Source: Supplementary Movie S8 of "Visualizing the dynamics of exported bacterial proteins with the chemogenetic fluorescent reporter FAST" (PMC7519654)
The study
The authors fuse FAST, a small protein tag that makes an added dye (fluorogen) fluoresce when it binds, to bacterial surface proteins, and image them live. In Escherichia coli MG1655 the tag is fused to the outer-membrane anchoring part of intimin.

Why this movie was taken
It is part of a set testing drugs that disturb cell wall synthesis. Here the bacteria, taken from a late exponential culture, are in LB with 100 µg/mL A22, which blocks polymerisation of the actin-like protein MreB. Left: TIRF fluorescence (green), intimin-FAST revealed by 20 µM HBR-3,5DM. This dye crosses membranes, so it can report tagged protein inside the cell as well as on its surface; TIRF excites only about the first 200 nm above the coverslip. Right: brightfield of the same field, cells bright on grey. Frames are 3 min apart; the printed clock (hours:minutes) runs from 00:00 to 00:57. Scale bar 5 µm.

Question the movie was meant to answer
Does the distribution of intimin-FAST along the cells change during A22 treatment, and if so where, how fast and how similarly from cell to cell?

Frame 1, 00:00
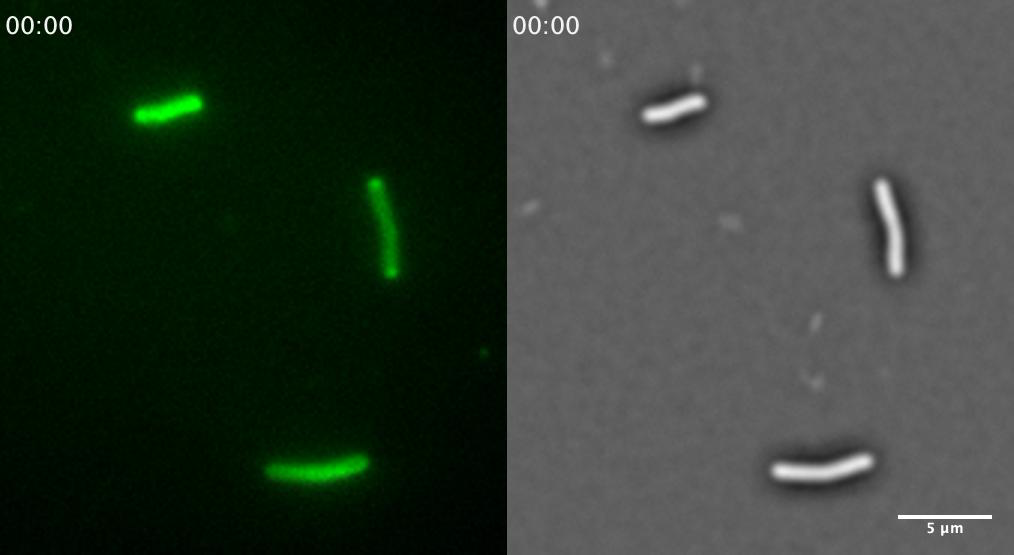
Three E. coli cells carry FAST on the membrane anchor of intimin, a β-barrel protein that crosses the inner membrane through Sec and is folded into the outer membrane by the BAM complex. In other work, outer-membrane proteins barely diffuse once inserted: new ones enter along the growing body and above all at division sites, with little or no insertion at old poles, so growth and division push older protein toward the poles (PMC9242858). MreB filaments under the inner membrane guide the enzymes that insert peptidoglycan along the side wall, keeping the cell a rod of constant width. A22 stops MreB polymerising, so the experiment asks whether the intimin pattern depends on that organised wall growth.

At this first time point the cells are still narrow, smooth rods, about 3.5 to 5.5 µm long, with no bulging or obvious constriction, so any loss of MreB has not yet altered their shape. Intimin-FAST already differs between them. The shortest cell is the brightest, too bright to judge its pattern well; the long cell is labelled along its whole length, most strongly at mid-body and less toward its poles; and the dimmest has a spot at each pole joined by a body signal a little over half as strong. Those spots probably are old polar protein, but because HBR-3,5DM enters cells, unexported protein could contribute.

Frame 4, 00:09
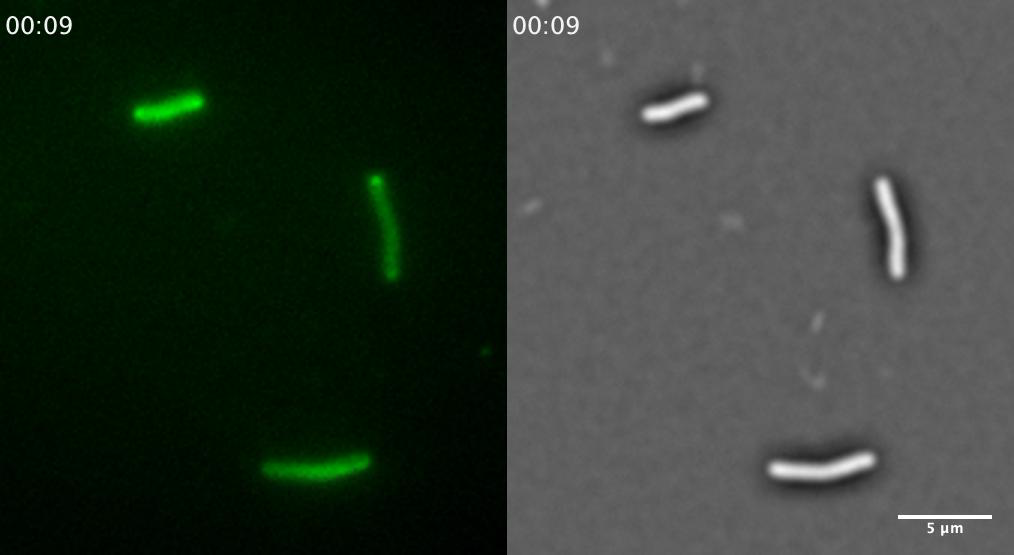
The bacteria are still rods and are elongating slowly: each has gained roughly 3–6% in nine minutes, the long cell most, and none has widened. A22 destabilises MreB filaments, but shape is held by the existing peptidoglycan and can change only as new wall is added. So little wall made this far would hide the loss. The drug dose may itself be slowing growth: in other work, wild-type E. coli already grows less above about 1.25 µg/mL A22 (PMC8102728), far below the 100 µg/mL used here.

Intimin-FAST has not clearly redistributed. The signal falls by about a quarter in all three cells, which could reflect bleaching, but growth this small can dilute it only slightly. In the dimmest cell, one polar spot brightens and then fades by 00:06 while the opposite one does the reverse. Protein anchored in the outer membrane would hardly move between poles this fast, so a slight tilt within the thin TIRF layer is a likelier cause. The brightest cell is now readable: it is labelled along its whole body, a little more strongly at the poles.

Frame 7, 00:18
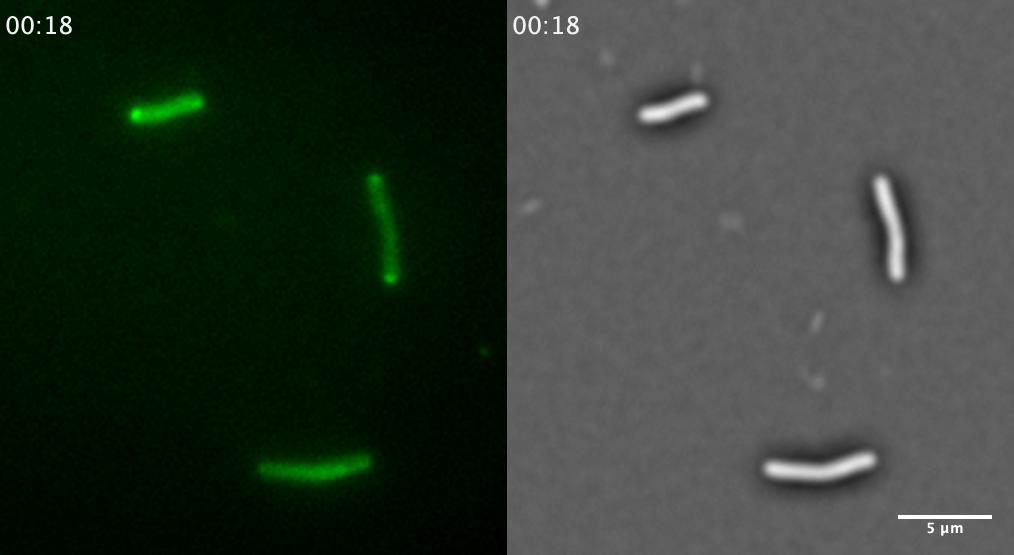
The bacteria keep elongating as rods without widening: each gains roughly another 4–5%. Eighteen minutes of A22 has therefore not visibly changed their shape, probably because little new wall has been added without MreB guidance.

Intimin-FAST becomes more uneven at the poles in two of the three cells. In the dimmest cell, the pole that had faded regains its spot by 00:12 as the opposite one weakens; in the brightest cell, one pole becomes the strongest point at the same time, about half as bright again as the body. Both patterns then persist to 00:18, while the long cell stays labelled along its body. A pole changing within three minutes, in two cells together, is too abrupt for the slow carriage of outer-membrane protein by growth. A small change in focus or contact with the coverslip within the TIRF layer could explain it; movement of unexported tagged protein is also possible. Polar redistribution caused by A22 is not established yet.

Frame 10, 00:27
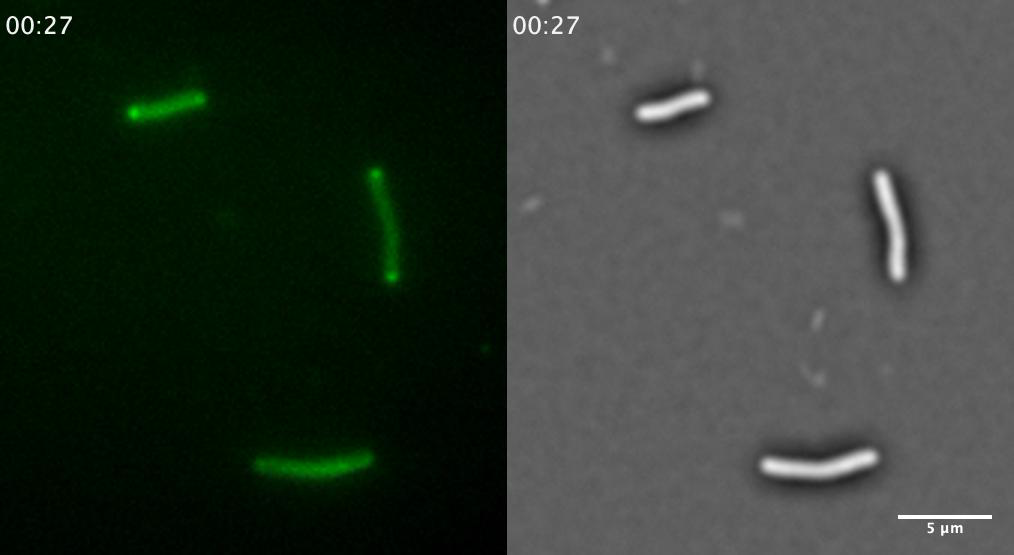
The bacteria are still building envelope slowly and as rods. The long cell and the dimmest one each gain about 5% in length, the shortest cell somewhat more, perhaps 7–8%, and none visibly widens or constricts. Cells have lengthened by about 15% since the start, a pace at which doubling would take about two hours, so little wall has been made since A22 was added. This may be why the older peptidoglycan still dictates shape.

Intimin-FAST now marks both poles of the dimmest cell: its weakened spot becomes clear again by 00:24 while its body stays faint. This largely restores the two-spot pattern seen at the start, which favours changing contact with the coverslip over protein moving between poles. In the brightest cell, the body dims by about a quarter and the prominent pole by somewhat less; the long cell remains labelled along its length without strong polar spots. Bleaching could lower the signal overall. Growth with little new tagged protein would dilute the body more than the inert poles, but 5–8% growth could explain only a small part. The response still differs between cells.

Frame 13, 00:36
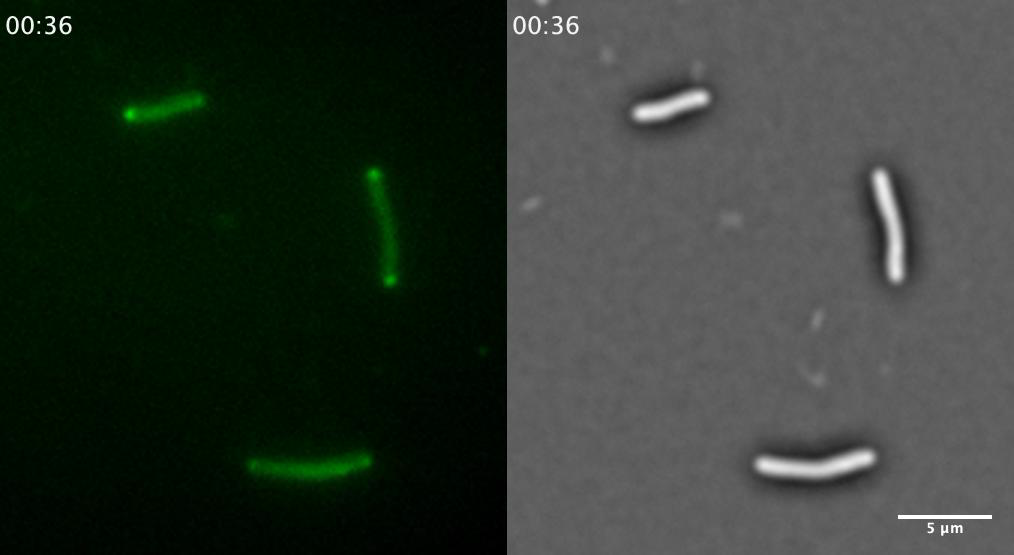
The bacteria keep adding envelope slowly along the rod, and two of them hold intimin-FAST at their poles. Each cell gains only about 3–5% in length, with no bulging or constriction and no clear widening after 36 minutes in A22, so the existing wall still sets the shape.

In the dimmest cell both polar spots persist through every time point, nearly unchanged in brightness, and stay at the tips as it lengthens. The shortest cell likewise keeps its strong spot at one pole, while its body and opposite pole fade by about a third. Such stability fits tagged protein held in inert polar envelope, although protein trapped inside at the pole would look similar. The spot in the shortest cell has now lasted since 00:12, which makes passing focus flicker a weaker explanation there, though a lasting change in contact with the coverslip remains possible. The long cell is still labelled mainly along its body, but one tip shows a spot at 00:33 that has largely gone again by 00:36. Protein in the outer membrane could not gather and disperse that quickly, so this tip probably came briefly closer to the coverslip, or unexported protein moved there. Polar contrast is holding or rising slowly, but unequally between cells, and without an untreated comparison it cannot be attributed to MreB loss.

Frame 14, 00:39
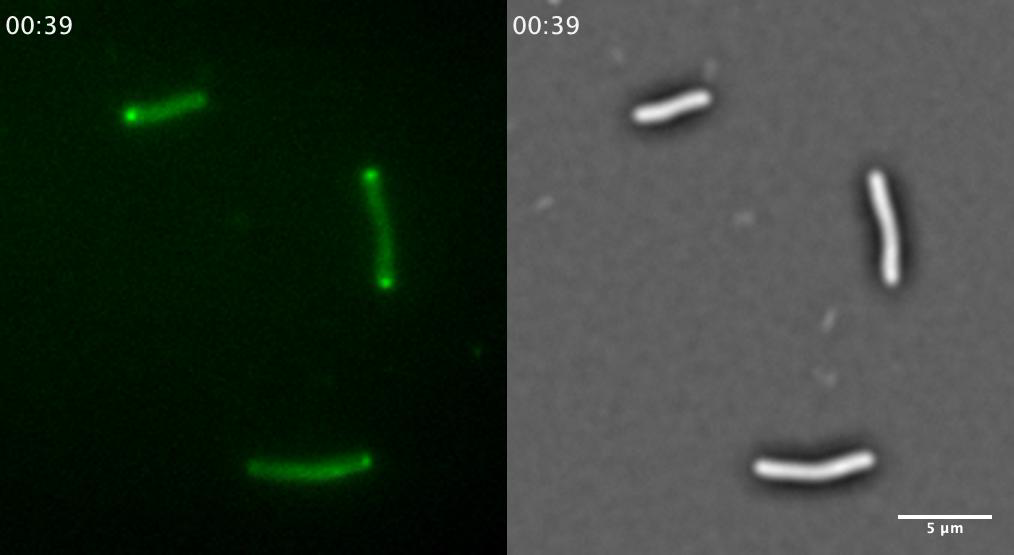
Intimin-FAST brightens at marked poles in all three cells within three minutes. Both polar spots of the dimmest cell gain about a third, the dominant pole of the shortest about a quarter, and the long cell again shows the tip spot glimpsed at 00:33, while its opposite tip has none. The bodies do not dim, so nothing shows protein leaving them for the poles.

No cell lengthens measurably or widens in this interval, so growth cannot have carried enough outer-membrane protein to the tips. Poles brightening together suggests a shared physical cause, and there is one: loose particles that had been still all shift together, and the cells move slightly relative to one another, so the sample was probably disturbed and the tips pressed closer to the coverslip or brought into focus. Tagged protein gathering inside the poles would look the same, but three cells doing so at once would be a coincidence. The long cell's spot must last through later time points before it counts as redistribution. After 39 minutes in A22, the existing peptidoglycan still holds the rod shape.

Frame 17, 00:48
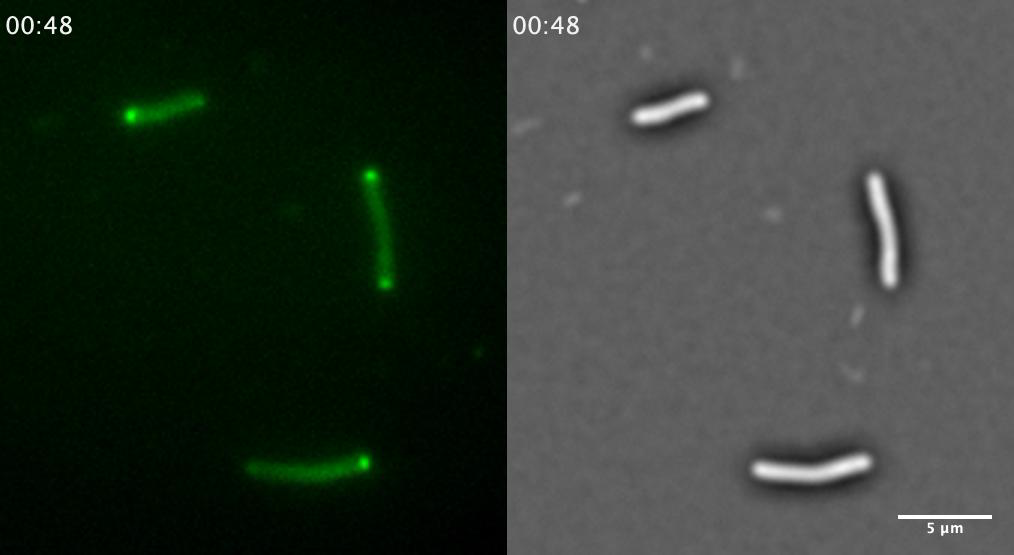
The long cell now holds a lasting polar focus of intimin-FAST. Its tip spot persists at every time point since 00:39 and strengthens to between two and three times the body signal, most clearly from 00:45, while the body dims slightly and the opposite tip stays without a spot. The other two cells keep their pattern, one polar spot in the shortest and two in the dimmest, over bodies that no longer fade clearly. One pole of the dimmest cell brightens a little further while its other pole weakens, and the shortest cell's pole rises only slightly. A single focus change shared by all poles therefore cannot explain everything, but the sample is still drifting, so each tip could be settling differently on the coverslip.

None of the cells lengthens measurably or widens, so growth appears to have nearly stopped and cannot be carrying outer-membrane protein to this pole. Bleaching could dim the body but not brighten the tip. Tagged protein accumulating inside the cell is a plausible alternative: in other work, protein aggregates collect at E. coli poles because the nucleoid excludes them (PMC3636022). HBR-3,5DM cannot distinguish such protein from surface protein. All three cells are now polar, but at different times and at one or two poles.

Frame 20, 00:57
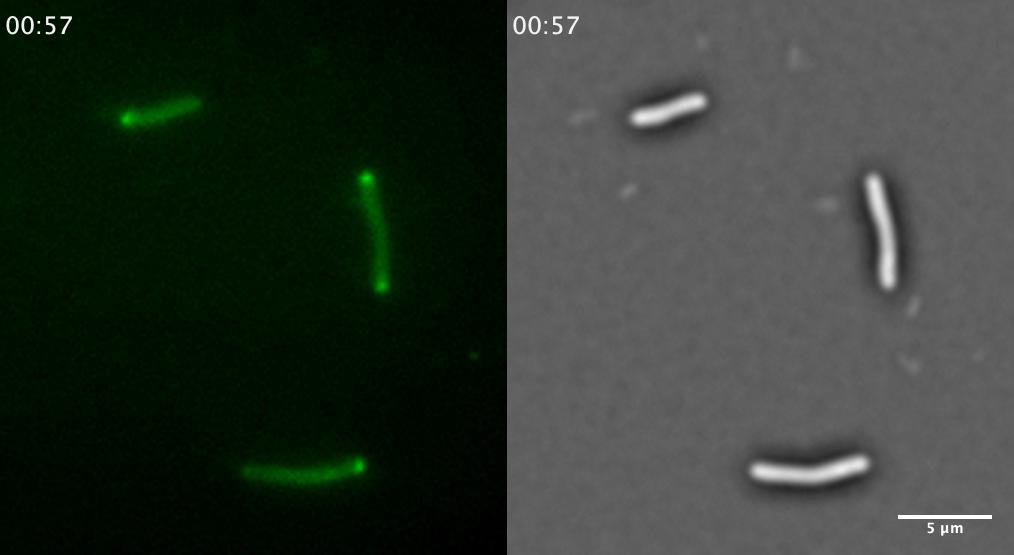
The cells keep their polar intimin-FAST but gather no more of it. One pole of the shortest cell, both poles of the dimmest and one tip of the long cell remain marked through 00:57, with labelled bodies between them. The spots of the shortest and long cells lose about a quarter to a third of their brightness, so the long cell's earlier strengthening does not continue, while those of the dimmest cell change little. Losing spot signal in two cells without a matching rise in the body suggests a change in contact, focus or bleaching rather than protein spreading back from the poles, and means spot brightness is a poor measure of protein amount.

No cell lengthens or widens measurably, which fits nearly arrested wall growth: without new peptidoglycan, MreB loss has little chance to round the rods. Over 57 minutes, polar contrast has therefore become more consistent, but it was partly present at the start and arose unequally. Old protein in inert poles or tagged protein trapped inside them remains possible; an untreated control and a dye that cannot enter cells would help separate A22's effect from these.

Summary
Intimin-FAST crosses the inner membrane and is inserted by BAM into the outer membrane, where proteins barely diffuse in other work. Insertion along the body and at division sites leaves older protein at inert poles (PMC9242858). MreB normally guides side-wall growth, and A22 should disassemble it.

The three cells lengthen by about 20% by 00:36–00:39, then stop. They never visibly widen, bulge or divide, probably because too little wall is made for MreB loss to show.

Intimin-FAST becomes more polar. Until 00:36 this is mostly because the body signal falls, by about 45–70%, while marked poles hold better. The dimmest cell has two polar spots at 00:00; they alternate in brightness until 00:18 and are steady from 00:24. The shortest cell has one dominant pole from 00:12. The long cell, labelled along its body, shows a tip spot briefly at 00:33 and lastingly from 00:39. At 00:39 marked poles brighten in all three cells together, just as the sample shifts. Dilution by 20% growth is too small to explain the body's loss. Bleaching, focus, contact with the coverslip and unexported protein may add to it.

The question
The movie answers partly. Apparent intimin-FAST distribution does change, toward the poles, but unequally: one pole in the shortest cell, one tip in the long cell, and both poles in the dimmest, which had them from the start. The strongest spots end at about two to three-and-a-half times the body signal. Compare 00:00, 00:18, 00:36, 00:39, 00:48 and 00:57. Contrast builds over tens of minutes, although individual spots appear within one three-minute interval, and it does not rise further at the end. The movie cannot show that A22 causes this: it has three cells, no untreated control and a disturbance at 00:36–00:39, and TIRF depth and a dye that enters cells leave protein movement, focus and location unresolved.

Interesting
First, elongation stops at about 00:36–00:39 in all three cells, before any rounding. In the companion movie at 1 µg/mL A22, cells from the same kind of culture grow, divide and visibly widen within 39 minutes and show no comparable polar spots, though their signal is dimmer. So the high dose may be halting growth, and spots may accompany arrest rather than MreB loss; the sample shift at the same moment is another suspect. I am fairly sure of the stop, not its cause. Untreated cells, an A22-resistant *mreB* mutant and a fluorescent D-amino acid pulse would help.

Second, the shortest and long cells each favour one pole. That could be the older pole, holding older envelope or inherited aggregates, which are known to collect there (PMC3636022). The asymmetry is clear but its basis is a guess. Tracking pole age through divisions, then comparing HBR-3,5DM with an impermeant fluorogen, would test it.

Third, the body signal falls by about 70% in the shortest cell, 60% in the long one and 40% in the dimmest, ending at similar levels and levelling off late. Uniform bleaching should largely preserve the ratios, and dye exchange makes a FAST tag resist bleaching in other work (PMC5615068). Tagged protein may be lost, contact with the coverslip may have changed, or all may approach a common residual signal. I am only moderately sure, because the shortest cell's early signal is near saturation. Unsaturated epifluorescence with bleaching controls would tell.

